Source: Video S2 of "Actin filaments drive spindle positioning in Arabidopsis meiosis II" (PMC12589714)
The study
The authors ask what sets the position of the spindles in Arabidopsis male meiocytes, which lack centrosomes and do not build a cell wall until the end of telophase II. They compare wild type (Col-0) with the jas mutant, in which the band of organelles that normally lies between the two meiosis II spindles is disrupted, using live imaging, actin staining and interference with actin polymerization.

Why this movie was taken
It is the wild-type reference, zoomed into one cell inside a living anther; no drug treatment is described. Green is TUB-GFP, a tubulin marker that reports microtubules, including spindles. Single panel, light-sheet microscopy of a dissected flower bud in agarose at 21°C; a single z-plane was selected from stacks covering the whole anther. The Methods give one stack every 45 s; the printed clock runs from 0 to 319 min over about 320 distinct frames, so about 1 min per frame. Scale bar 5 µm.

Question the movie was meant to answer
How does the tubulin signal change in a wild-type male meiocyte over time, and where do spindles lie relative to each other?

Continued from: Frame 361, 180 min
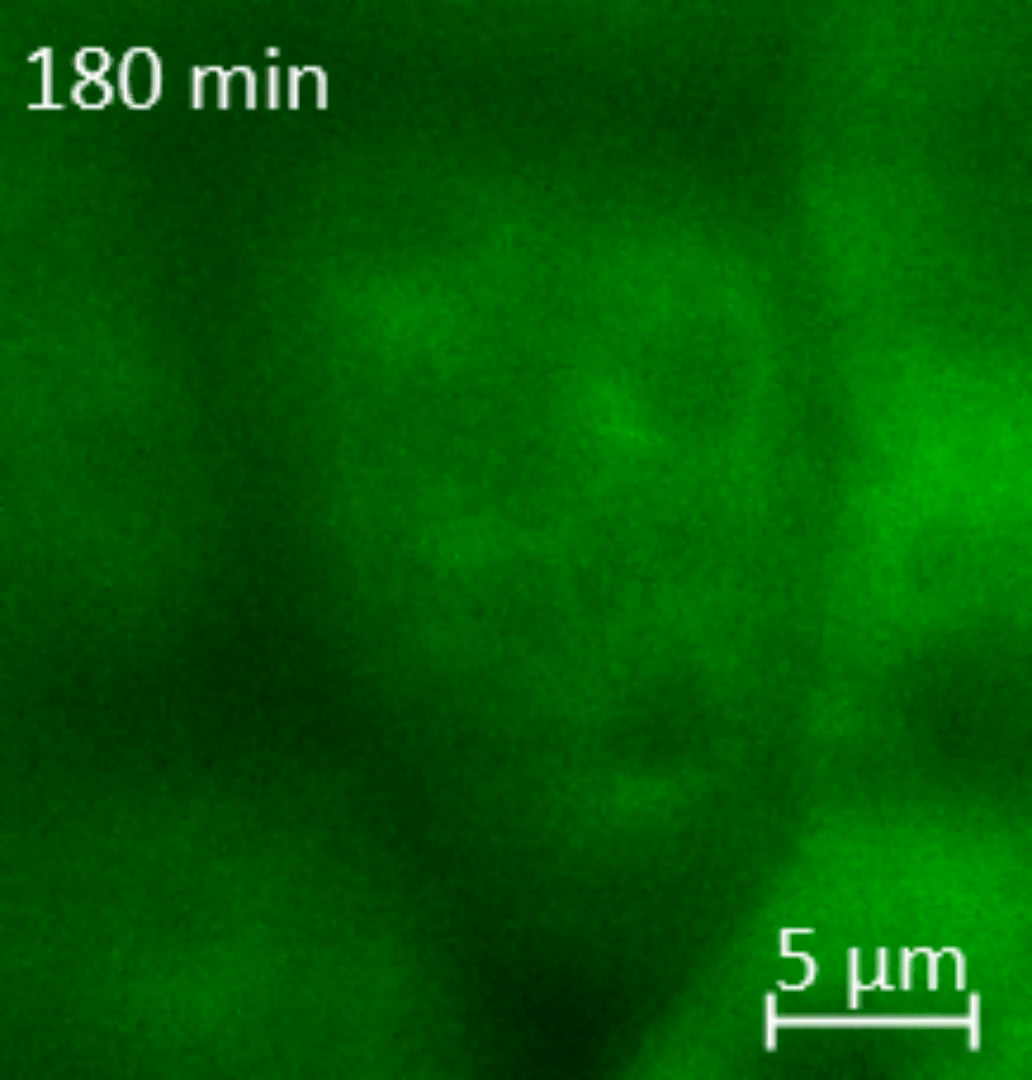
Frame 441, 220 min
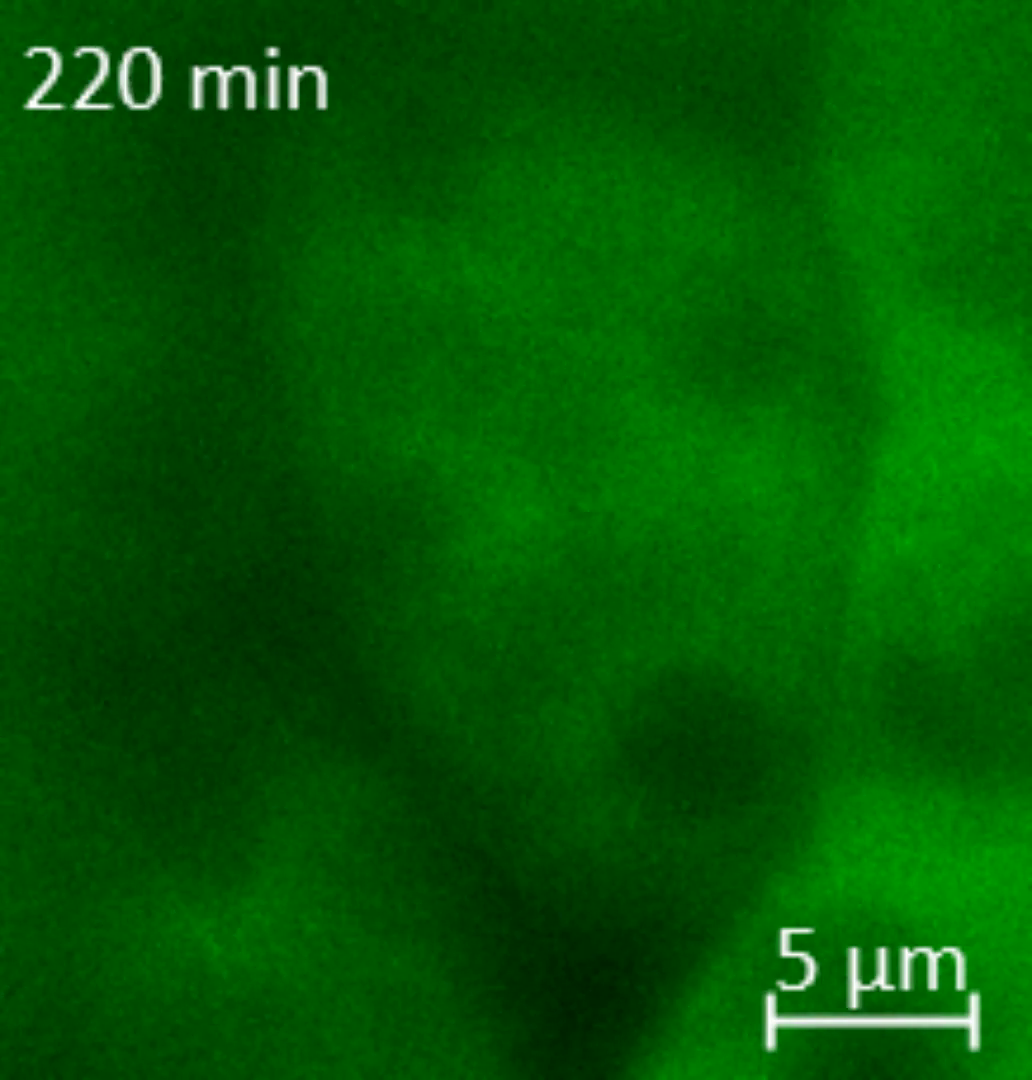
The meiocyte has probably sealed envelopes around its new chromatid sets and is enlarging the nuclei before dividing its cytoplasm. The two visible discs, one from each second-division array, become clear, dark and round by 186–194 min. The smaller grows from about 2 to 4 µm, while the other reaches about 3.5–4 µm. As after meiosis I, nuclear import and chromatin loosening probably drive this swelling. Their centres now lie about 10 µm apart. One nucleus blurs at 206 and 220 min but is sharp at 214 min, so it is probably moving in and out of the plane.

From about 198 min a third, fainter tubulin-poor disc, 2–3 µm across, appears against the opposite flank. It lies near where the far end of the sister array lay at 175 min, so it is probably that array's second nucleus, slightly out of focus. Because it borders the dark space outside the cell, it makes the flank look indented in single frames.

Spindle remnants disappear more slowly: the polar TUB-GFP cap fades by 194 min. Hazy, shifting tubulin patches gather between the nuclei, with one recurring on the inner face of the third nucleus and brightest at 218 min. They may be early radial arrays linking the nuclei, which in Arabidopsis form overlap zones that set the division planes (PMC3084865); no fibres are resolved. No furrow or dividing wall is visible.

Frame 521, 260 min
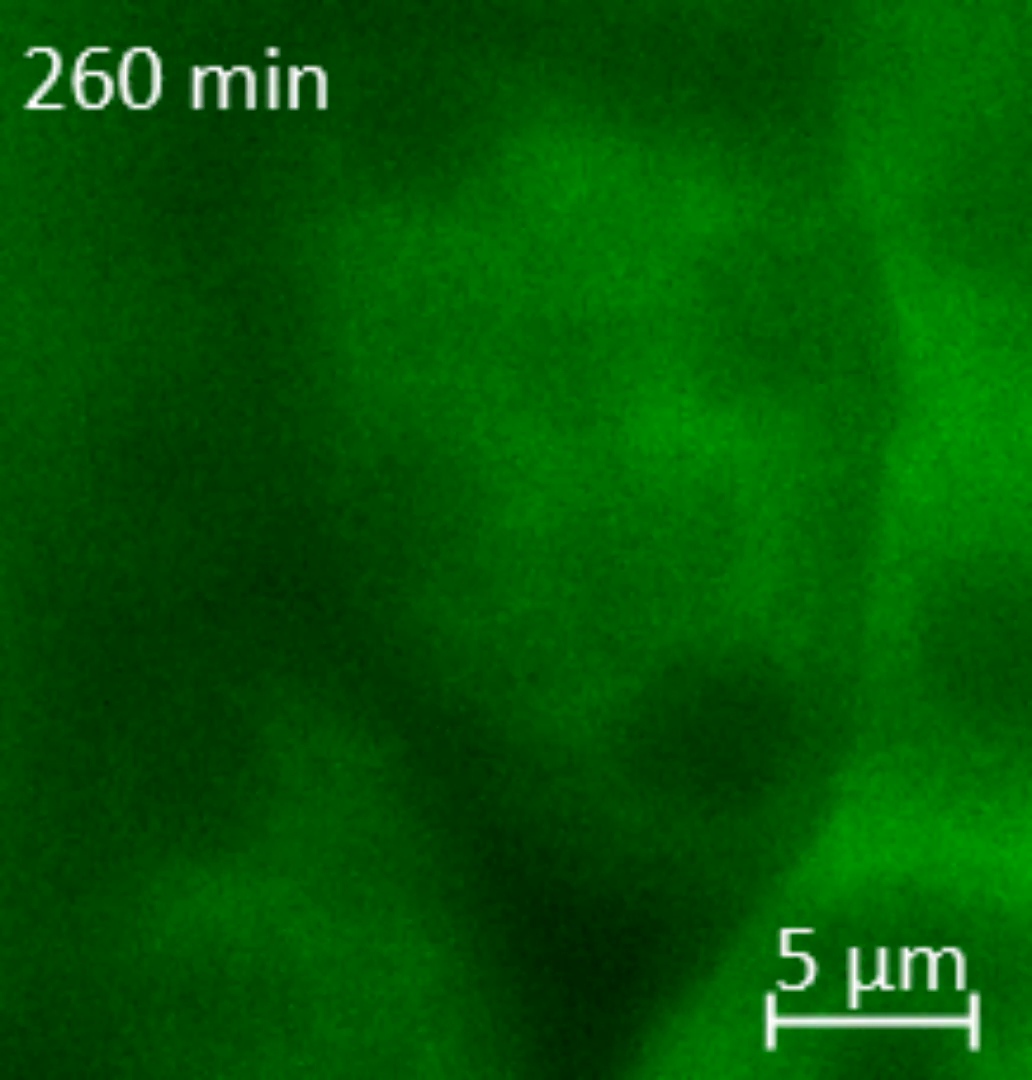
The meiocyte remains in a slow post-meiotic phase, holding its new nuclei apart while it probably organises the microtubules that will mark where its cytoplasm divides. The two clearest nuclei stay tubulin-poor, about 4–4.5 µm across and roughly 10 µm apart, so their swelling has largely levelled off. One, blurred at 220 min, is clearer by 234–254 min and softer again at 260 min, which supports movement through the plane rather than envelope loss. The third, fainter disc persists at the opposite flank as a round area about 2.5–3 µm across, which strengthens its reading as a nucleus.

Between them, TUB-GFP forms short-lived patches: a band beside one nucleus at 234 min, then spots that shift through 240–246 min, one of them on the inner face of the third nucleus, and a broad haze by 260 min. This would fit dynamic radial arrays meeting between nuclear domains, but no fibres or mini-phragmoplast are resolved.

The cell edge between the third nucleus and the nearer clear nucleus, nearly straight at 218 min, has moved inward by about 1 µm beyond the cell's slight drift. This could be the start of a furrow between two nuclear domains, although so small a shift could also come from rounding or focus. No wall is distinguishable across the cell.

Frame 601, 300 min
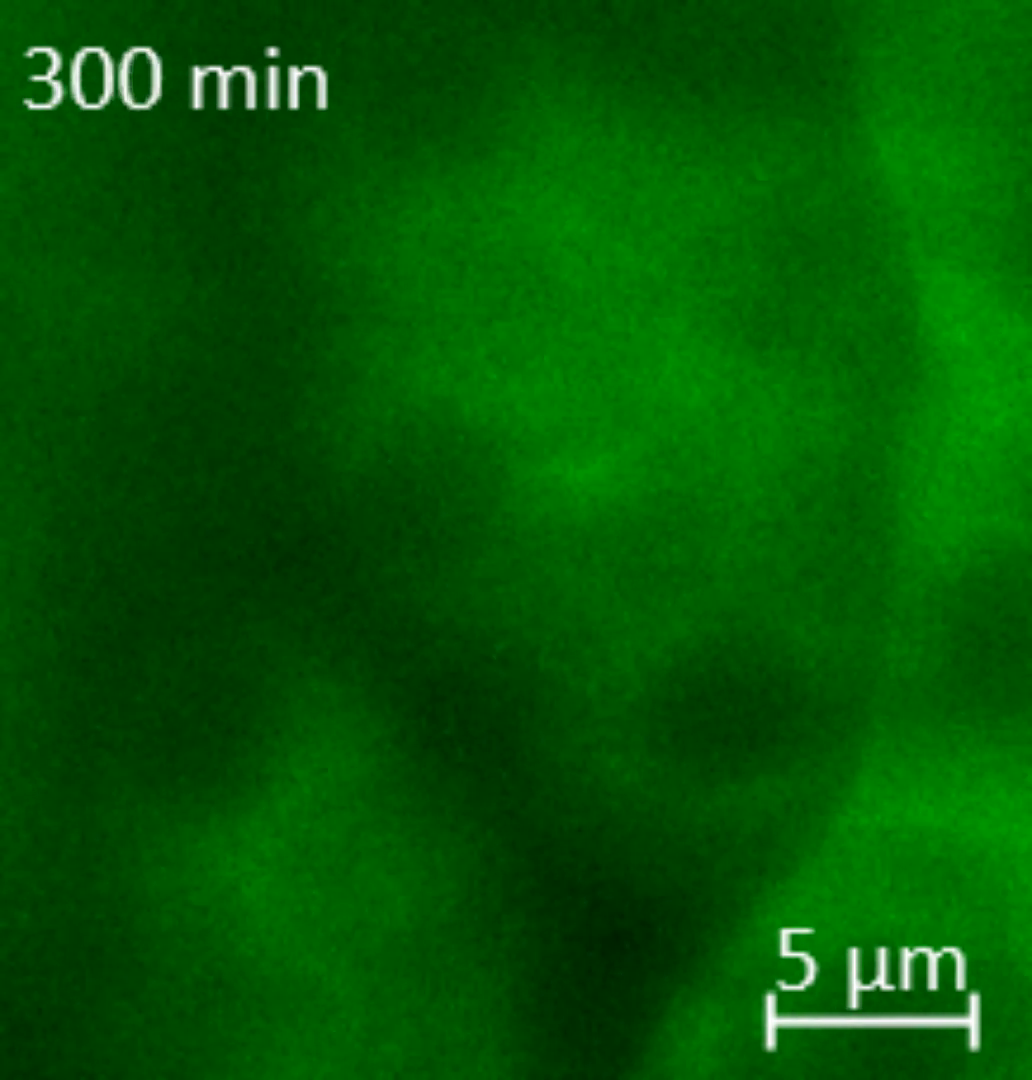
The meiocyte probably continues organising microtubules between its nuclei and has begun to draw in its edge, but it has not visibly divided its cytoplasm. The two clearest nuclei still exclude tubulin and stay 10–11 µm apart. One is distinct at 274–280 min but faint before and after. The other is sharp until 280 min and looks softer and flatter by 300 min. Neither fills with TUB-GFP, so movement through the plane is likelier than envelope loss. The third nucleus at the opposite flank is now a clearer disc, about 3 µm across.

The internuclear signal keeps reshaping. A small TUB-GFP spot lies beside the third nucleus, on its inner side, at 266 min; signal there is less distinct at 280 min, then returns as a patch at 286 min and a short streak at 300 min. This recurrence, facing the other nuclei, could mark overlapping radial arrays at a future division plane, although no fibres are resolved.

Between the third nucleus and the nearer clear nucleus, the cell edge moves inward by a further 1–2 µm beyond drift, turning a straight flank into a dark notch by about 300 min. Its position between two nuclear domains makes an early cytokinetic furrow the likeliest reading; shrinkage of the cell or tilt of its surface remains possible. No wall crosses the cell.

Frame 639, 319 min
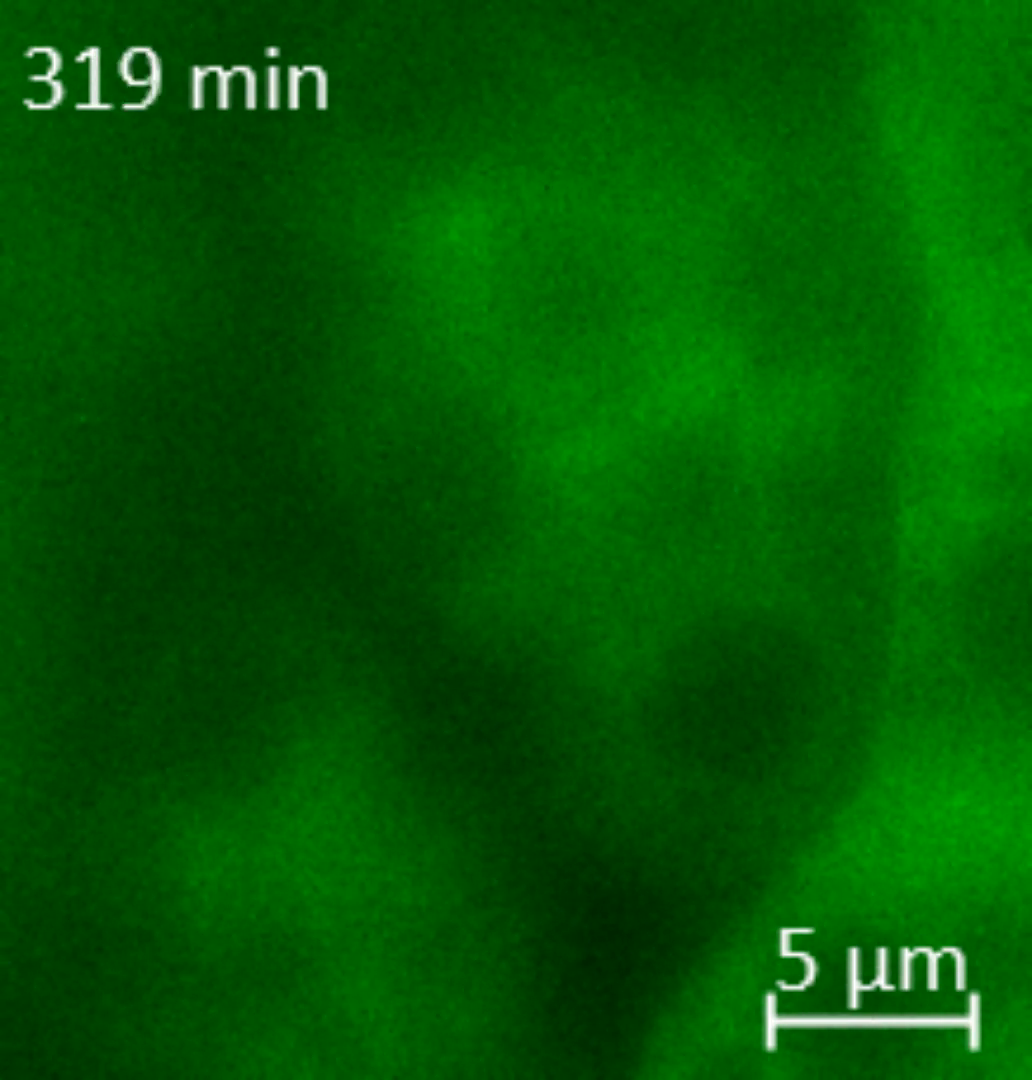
The meiocyte is probably gathering microtubules along the boundaries between its nuclear domains, but it has still not completed division when the record ends. Until 310 min, the brightest TUB-GFP is a short, fluctuating streak on the inner face of the third nucleus. From 312 min, a patchy band extends from there toward the opposite flank, and it persists through 319 min between the two clearest nuclei. That position fits radial arrays overlapping at a future division plane, although no fibres are resolved and tubulin-rich cytoplasm squeezed between nuclei could look similar.

One nucleus is clear at 306 and 316 min but faint at 319 min, which again suggests movement through the plane. A dim area about 3 µm across, ringed by brighter cytoplasm, becomes distinct beside it by 316–319 min, possibly the fourth nucleus; with the third at the flank, that would complete the expected set. The notch between the third nucleus and the nearer clear nucleus persists but has not deepened measurably since 300 min, while the opposite flank, between the two clearest nuclei, has dimmed, perhaps where another furrow is starting. No wall crosses the cell.

Across the movie, this wild-type cell kept its second-division spindles 10–11 µm apart through metaphase II, then closer, to about 6.5–7 µm, as anaphase II ended. They were not parallel at metaphase in this plane; their true three-dimensional angle remains unknown.

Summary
The meiocyte ran two divisions in one cytoplasm, apparently reusing a limited tubulin pool. TUB-GFP gathered around the nucleus by 35 min and entered it at 44–45 min, probably at envelope breakdown. Without centrosomes, microtubules collapsed onto the chromosomes into an oval mass within minutes; it loosened, then reset its axis, probably through motors and crosslinkers. The spindle became a slender rod by 76 min and split into interzonal halves by 80 min, consistent with anaphase I and then telophase I. Two tubulin-excluding nuclei had re-formed by 96 min.

Both nuclei gained microtubule rims by 134 min and filled with tubulin at 139–140 min. Two separate spindles then formed, brightened into focused arrays by 166 min, narrowed in probable anaphase II by 170 min and were largely dismantled by 180 min. New nuclei swelled: two were clear, a third was probable at the flank from about 198 min, and a possible fourth appeared near the end. Shifting tubulin patches, possibly radial arrays, gathered between them. A notch, probably an early furrow, deepened between two nuclear domains until about 300 min, but no completed cytokinesis was visible by 319 min. Chromosome stages are inferred from tubulin alone.

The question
The movie partly answers it. Tubulin changes are clear: a perinuclear cage (45 min), one spindle (70–76 min), two perinuclear arrays (140 min), two spindles (148–170 min), then interzonal arrays and their loss (175–180 min). The second spindles stay separate, 10–11 µm apart through metaphase II, with tubulin-poor cytoplasm between them at 140–155 min; as anaphase II proceeds their centres close to about 6.5–7 µm by 175 min. The brighter one lies roughly across the line joining them. Their in-plane axes differ by about 35° at 166 min and 10–15° by 175 min. A single plane cannot give their true angle, as one spindle appears tilted. Organelles and actin are unlabelled, so one wild-type cell shows normal separation but not what maintains it.

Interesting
1. Envelope breakdown to the probable start of anaphase took about 30 min in both divisions (44 to about 75 min; 140 to about 168 min), although the second spindles are smaller and held their shape sooner. Cell-cycle timing, rather than spindle size, might set the interval. Confidence is moderate for the timing and low for the cause, because this is one cell and anaphase is inferred from tubulin. Three-dimensional timing across many cells, with chromatin and tubulin markers, would test it.

2. Tubulin signal between the interkinesis nuclei fell until 100 min, rose again by 109–118 min with faint streaks running from nucleus to nucleus, then dimmed as nuclear rims appeared by 134 min. It is probably a loose microtubule network occupying the organelle zone, as reported at this stage in other live imaging (PMC6559805), perhaps within tubulin-rich cytoplasm. The intensity change is fairly certain, its fibrous nature less so. A plus-end marker, an organelle marker and brief microtubule depolymerisation would test this.

3. Between 166 and 173 min the brighter second spindle turned by nearly 30°, while the two arrays drew from about 10 to 7 µm apart. Whatever keeps the spindles separate may therefore hold most firmly until metaphase II and yield once chromatids separate. Confidence is low to moderate, since rotation through the plane could mimic both changes. Three-dimensional pole tracking, with and without actin inhibition or in *jas*, would test it.

